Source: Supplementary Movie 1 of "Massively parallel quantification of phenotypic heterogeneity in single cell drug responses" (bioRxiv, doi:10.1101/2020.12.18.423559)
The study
The authors build a microfluidic chip that traps single cells, pushes each one through a narrow constriction into its own chamber (an "apartment"), and keeps it under flowing medium for days while automated microscopy follows it and any descendants.

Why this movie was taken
It is part of the drug-response experiments. The cells are MOLM-13, a human acute myeloid leukemia line with an internal tandem duplication in FLT3 that makes this kinase hyperactive. They are under continuous exposure to 0.75 nM quizartinib (AC220), a FLT3 inhibitor. The frames are a single grey view with no fluorescent marker visible. The field shows many apartments, each beside a serpentine bypass channel; numbers etched in the chip are apartment addresses. Loading aims at one cell per apartment. A frit with 2 µm gaps at the back of each apartment lets fluid through but retains cells. The printed clock runs from 0 to 120 hr; the frame interval is not stated and no scale bar is visible. The paper's chip imaging uses a 10X objective.

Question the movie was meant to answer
What happens over time to individual cells in separate apartments, and to any descendants, under this drug?

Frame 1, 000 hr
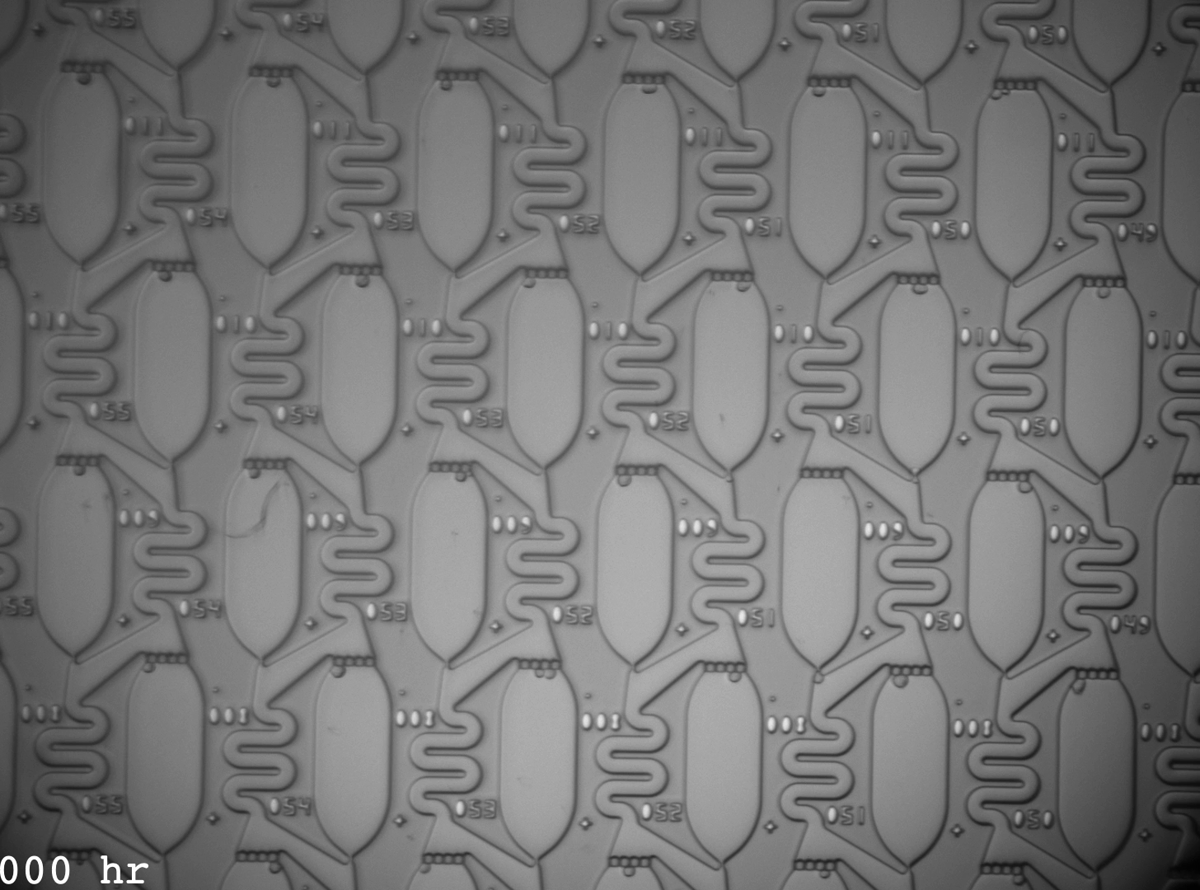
MOLM-13 cells are leukemic blasts of the monocytic lineage that grow in suspension, so they stay rounded and do not anchor themselves. Here, flow carries each cell into its apartment and holds it against the frit. In other work, FLT3-ITD signals without needing its ligand, driving STAT5, PI3K-AKT and RAS-ERK, which promote cell-cycle entry and hold back apoptosis. Quizartinib blocks that kinase activity. At 0.75 nM, close to the 0.89 nM reported to halve the viability of this line (PMC7082118), some signalling probably persists, so cells could divide, arrest or die. Because each apartment keeps a founder with its progeny, the experiment can show whether cells of one line differ in fate, which a bulk culture would average out.

At 0 hr the population is at its founding state. Nearly every apartment holds one smooth, round cell at the frit, with no colonies yet. Two seem to hold two, so growth there could not be assigned to one founder. In the close-up, one apartment's frit is bare while a small round body, probably a cell, sits at its entry constriction, apparently not yet pushed through. Two apartments that already hold a cell have a similar small body at the entry, so they could gain a second cell without any division. The cells look intact, without obvious blebbing or fragmentation, but this unlabelled view cannot report FLT3 activity, cell-cycle phase or early apoptosis.

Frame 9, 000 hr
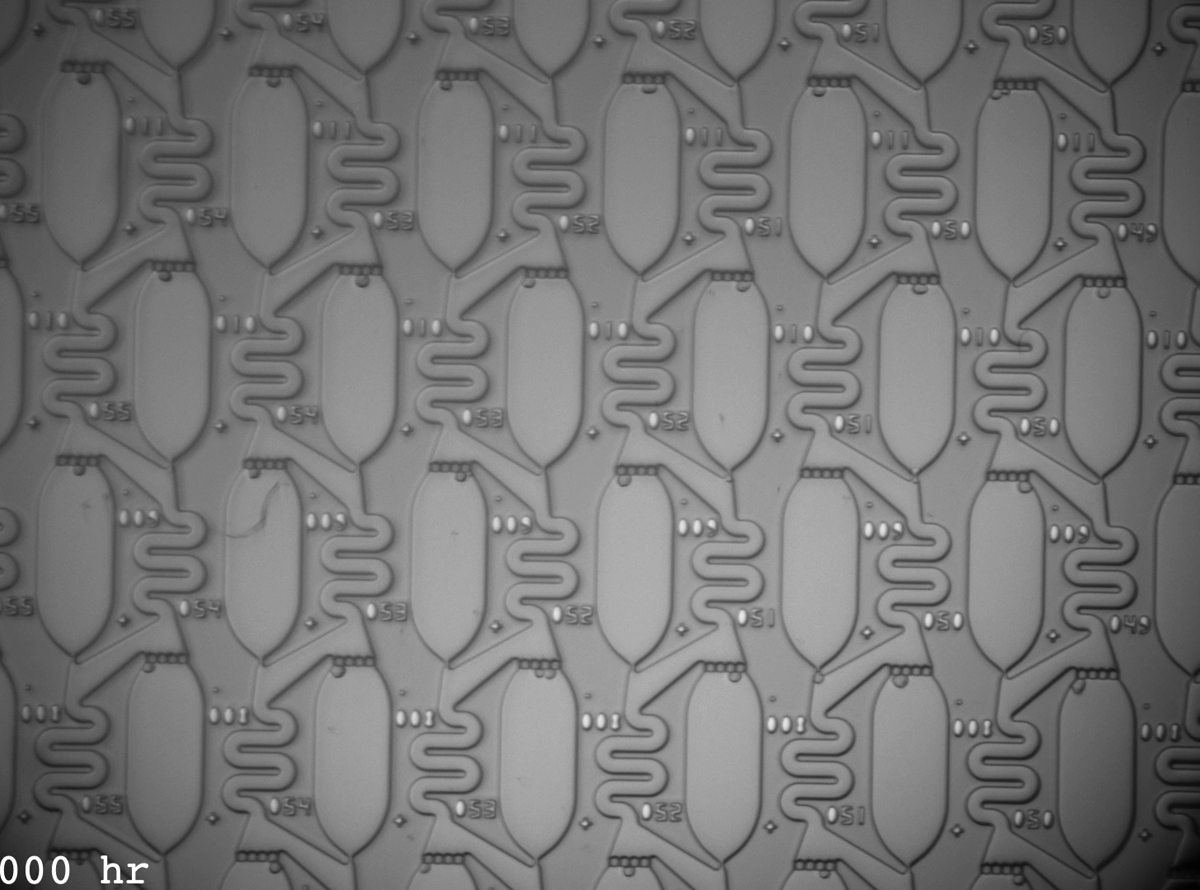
The MOLM-13 founders show no visible change: each round cell remains against its frit, the apartments that seemed to hold two cells still do, and the probable cell at the entry of the empty apartment has not moved through. The clock still reads 0 hr, so little or no culture time may have passed, and the absence of division or death says nothing yet about drug sensitivity.

Quizartinib could already be reducing FLT3-ITD signalling, since in other work kinase inhibitors lower downstream phosphorylation within minutes to hours. The visible consequences come later: leukemic cells of this kind usually take about a day or more to double, and apoptosis after FLT3 inhibition typically develops over many hours to days, as survival proteins such as MCL-1 decline. These positions therefore serve as the baseline for following each founder's fate.

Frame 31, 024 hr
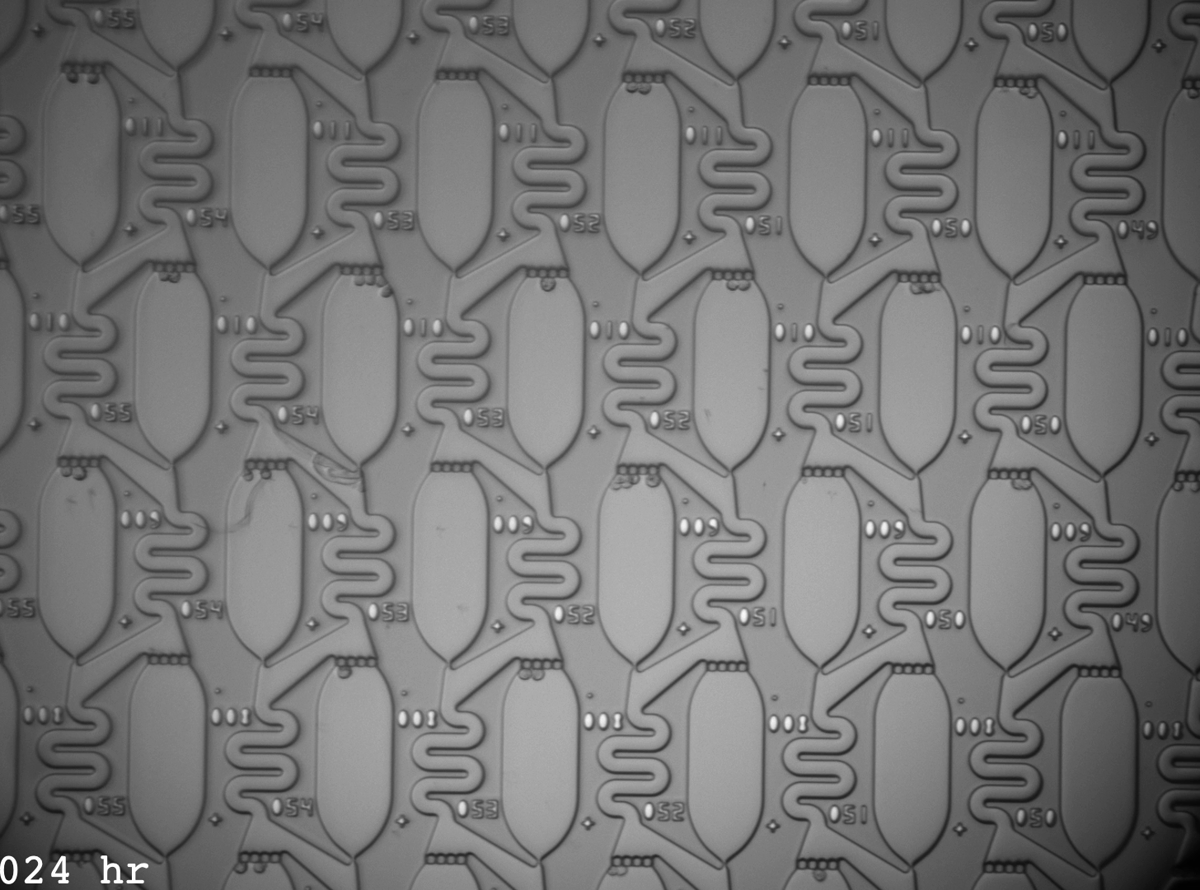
The MOLM-13 founders have diverged within a day. Eight apartments that held one cell now hold two rounded bodies, most simply explained by one division. Proliferation therefore probably persisted in part of the population, either because residual FLT3-ITD signalling was sufficient or because those founders were already past the G1 restriction point when the drug arrived. In two of the eight, however, a small body sat at the entry at 0 hr and is gone, so the second cell may have been pushed in. Two founders still sit alone.

Two apartments go further: one holds four smooth cells and another four or five irregular bodies. Two divisions within 24 hours would be fast for this line, so these could include a newly captured cell. A film of debris has also settled in the channel at the entry of the four-cell apartment, where it might slow flow and drug delivery.

Nine previously occupied frits are now bare. Apoptosis is possible, with fragments passing the 2 µm gaps, but a dead cell would often leave a visible remnant, so flow reversal or washout is at least as likely. The probable cell at the entry of the empty apartment has also gone without appearing inside. This qualifies my earlier baseline: cells can apparently leave, so an empty apartment cannot be scored as drug killing, and descent is inferred rather than tracked.

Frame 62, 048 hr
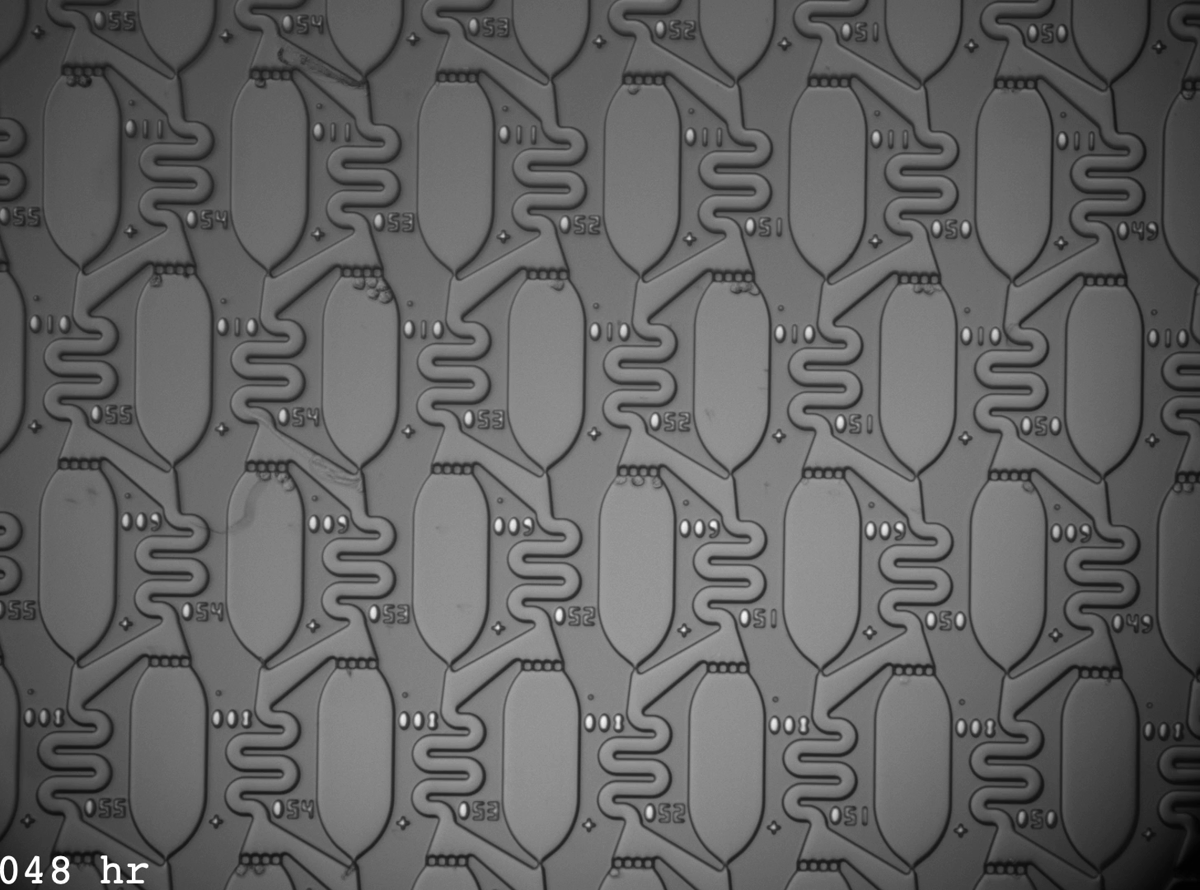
Loss now outweighs division among the MOLM-13 cells, although the outcome still differs between apartments. Of about ten pairs at 24 hr, three have left bare or nearly bare frits and three are down to one body. The irregular group of four or five is down to three, and one of the two lone founders is gone. Ragged and shrunken remnants at some frits fit apoptosis, probably because inhibited FLT3-ITD no longer sustains STAT5 and the survival proteins it supports. In other work, FLT3 inhibitors lower MCL-1 and kill this line (PMC9899255). Without a death marker this stays an inference, and because focus and illumination changed, a paler look alone is not a sign of death: the growing group also looks paler.

A minority persists. The smooth group of four is now five, consistent with continued division but also with one arrival, and the other four pairs hold two bodies or have gained a third. One apartment that was bare at 24 hr now holds a small, dark, compact body that must have come from elsewhere. That strengthens the earlier caution that cells or their remains move between apartments, so neither gain nor loss alone proves a fate.

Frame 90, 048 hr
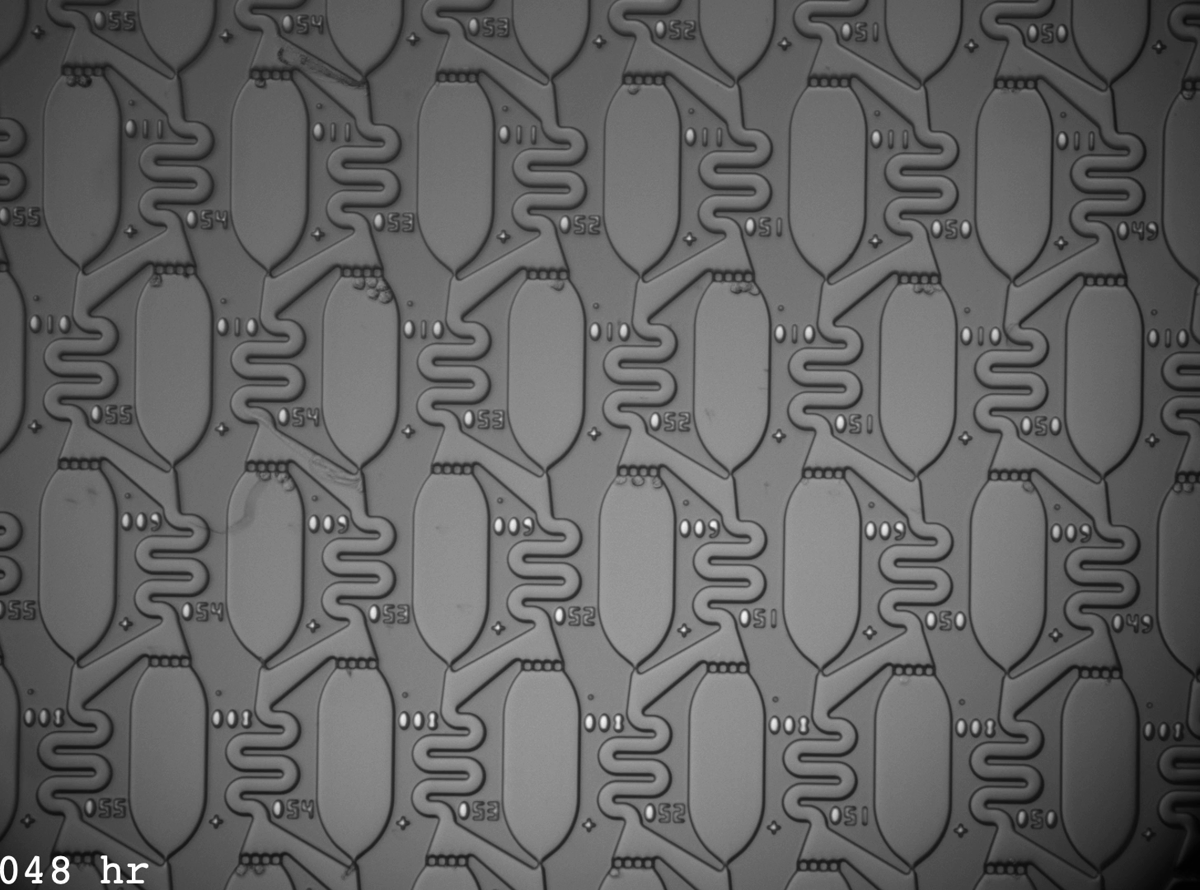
The MOLM-13 cells show no visible change: each surviving pair, cluster and shrunken remnant sits at the same frit, and no cell divides, breaks up or changes apartment. The clock still reads 48 hr, so little or no culture time has probably passed and this may be the same time point held on screen. The stillness is therefore not evidence that the survivors have arrested under quizartinib or that killing has stopped.

If the movie shows only about one time point per day, as the repeated clock readings suggest, a division followed by loss of a daughter could look like a cell that did nothing, and death could look like escape. Counts at 48 hr thus give only the net result of birth, death and movement. Whether the persisting clusters retain enough FLT3-ITD signalling to keep growing can be judged only at a later time point.

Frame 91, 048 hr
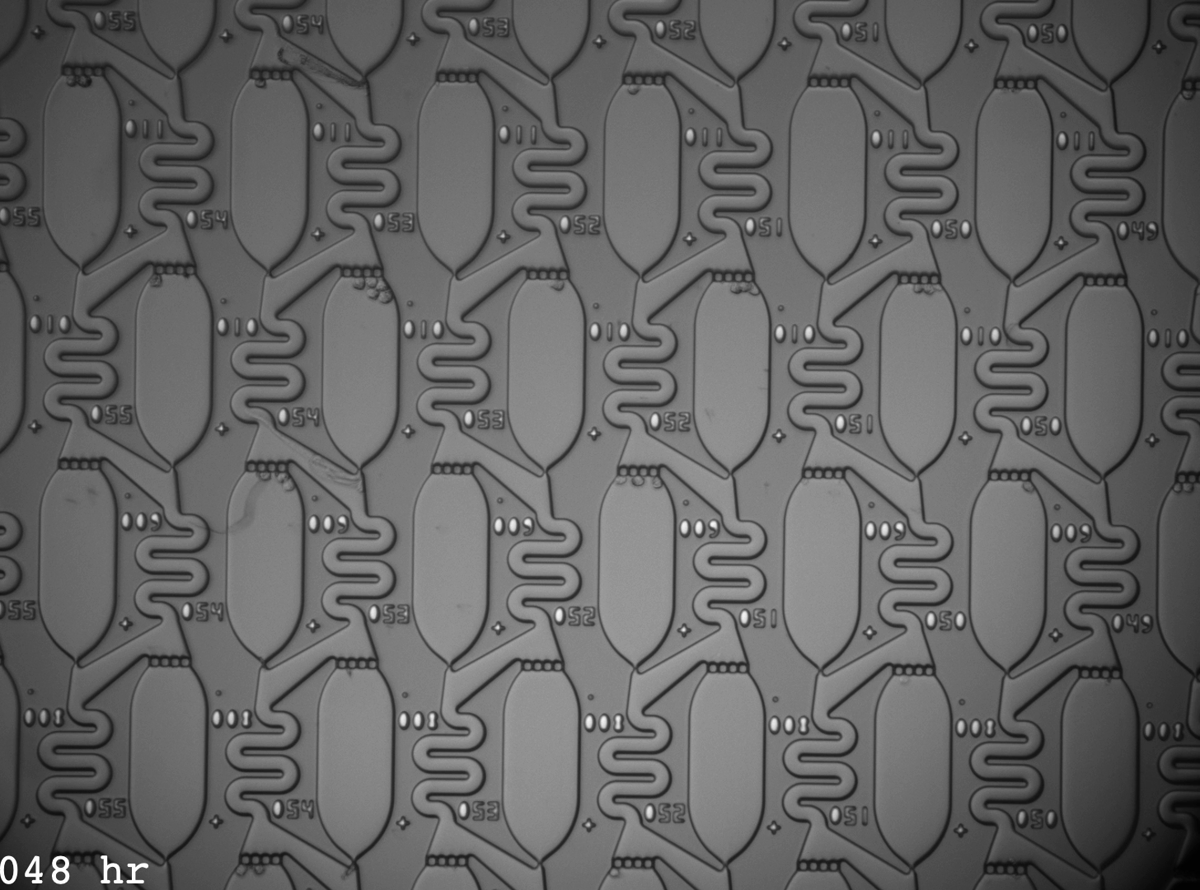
The MOLM-13 cells again show no visible change: in the close-up, the faint remnant and the irregular single cell at a neighbouring frit keep the same place and outline, and the larger clusters elsewhere keep their numbers. Unanchored cells in flowing medium would be expected to shift or reshape at least slightly over hours, so this match, with the clock still at 48 hr, strengthens the reading that one time point is being held. It tells us nothing new about arrest, survival or killing under quizartinib, and the next clock reading is needed to see whether the persisting clusters grow or shrink.

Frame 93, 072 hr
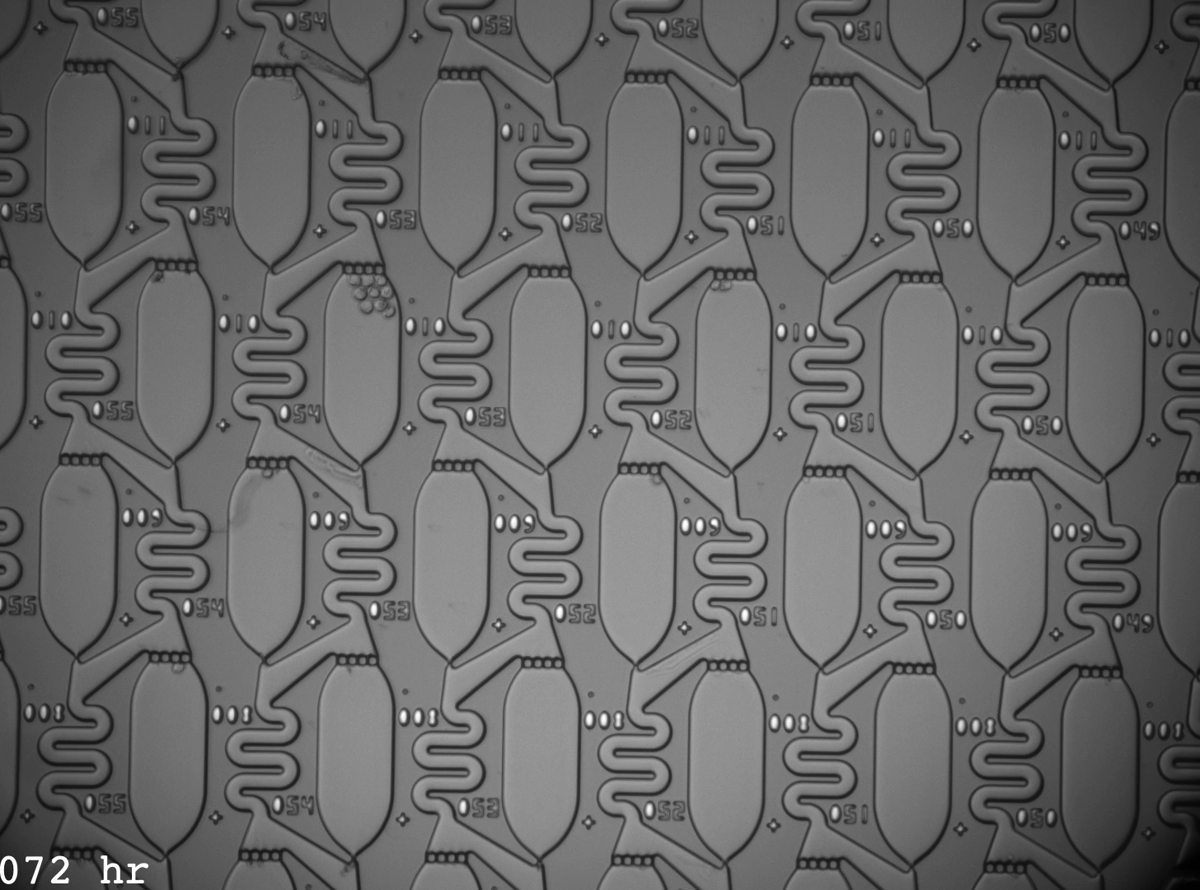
The MOLM-13 population has split sharply: one apartment's colony nearly doubles while nearly all others shrink or disappear. The five cells at 48 hr are now nine smooth, round cells packed near the frit. That fits almost one division per cell in 24 hr, so this colony is cycling at close to the usual untreated rate. Captured strays could have added to it, but division is simpler.

Elsewhere, three trios are down to one or two bodies, two groups of two or three have left only thin residue, and four single bodies are gone. This probably reflects continuing apoptosis and clearance of remnants, though washout remains possible. A body now sits at a previously bare frit and the surviving pair lies at the opposite end of its frit, so cells still move.

Neighbours are fed from the same supply, so the contrast could reflect a cell difference, such as stronger residual FLT3-ITD output, bypass RAS-ERK signalling or a survival protein the founder happened to carry. Exposure may not be identical, however, because the film of debris still lies at this colony's entry. One unlabelled colony cannot distinguish pre-existing resistance from a local effect or chance survival at this low dose.

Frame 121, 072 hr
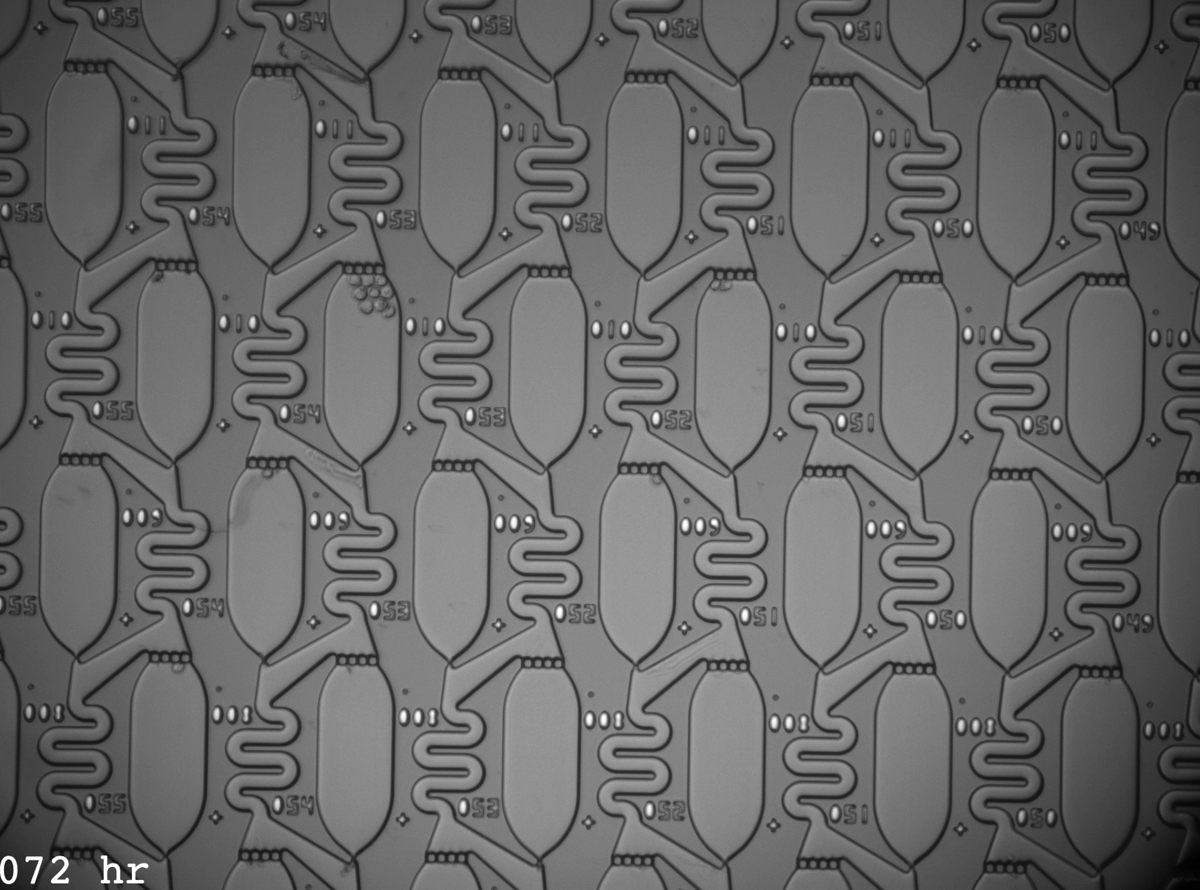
The MOLM-13 cells show no visible change: the colony keeps its nine rounded cells in the same packing, and the single bodies elsewhere keep their places and outlines. A colony that had almost doubled in a day would be expected to show some rounding, division or reshuffling over several hours. With the clock still at 72 hr, this is most likely one time point being held, so it does not show that the colony has arrested or that killing has ended.

If the expansion reflects a cell difference, its stability is the open question. In HeLa cells exposed to a death ligand, sisters die almost together soon after they divide and less so as time passes, because protein levels drift (PMC4207462). In MOLM-13 itself, sister cells resemble each other in gene expression, and lineage tracing found states that precede survival of 10 nM quizartinib (PMC7618455). Continued growth at the next clock reading would favour a more stable tolerance over briefly inherited proteins, without proving it.

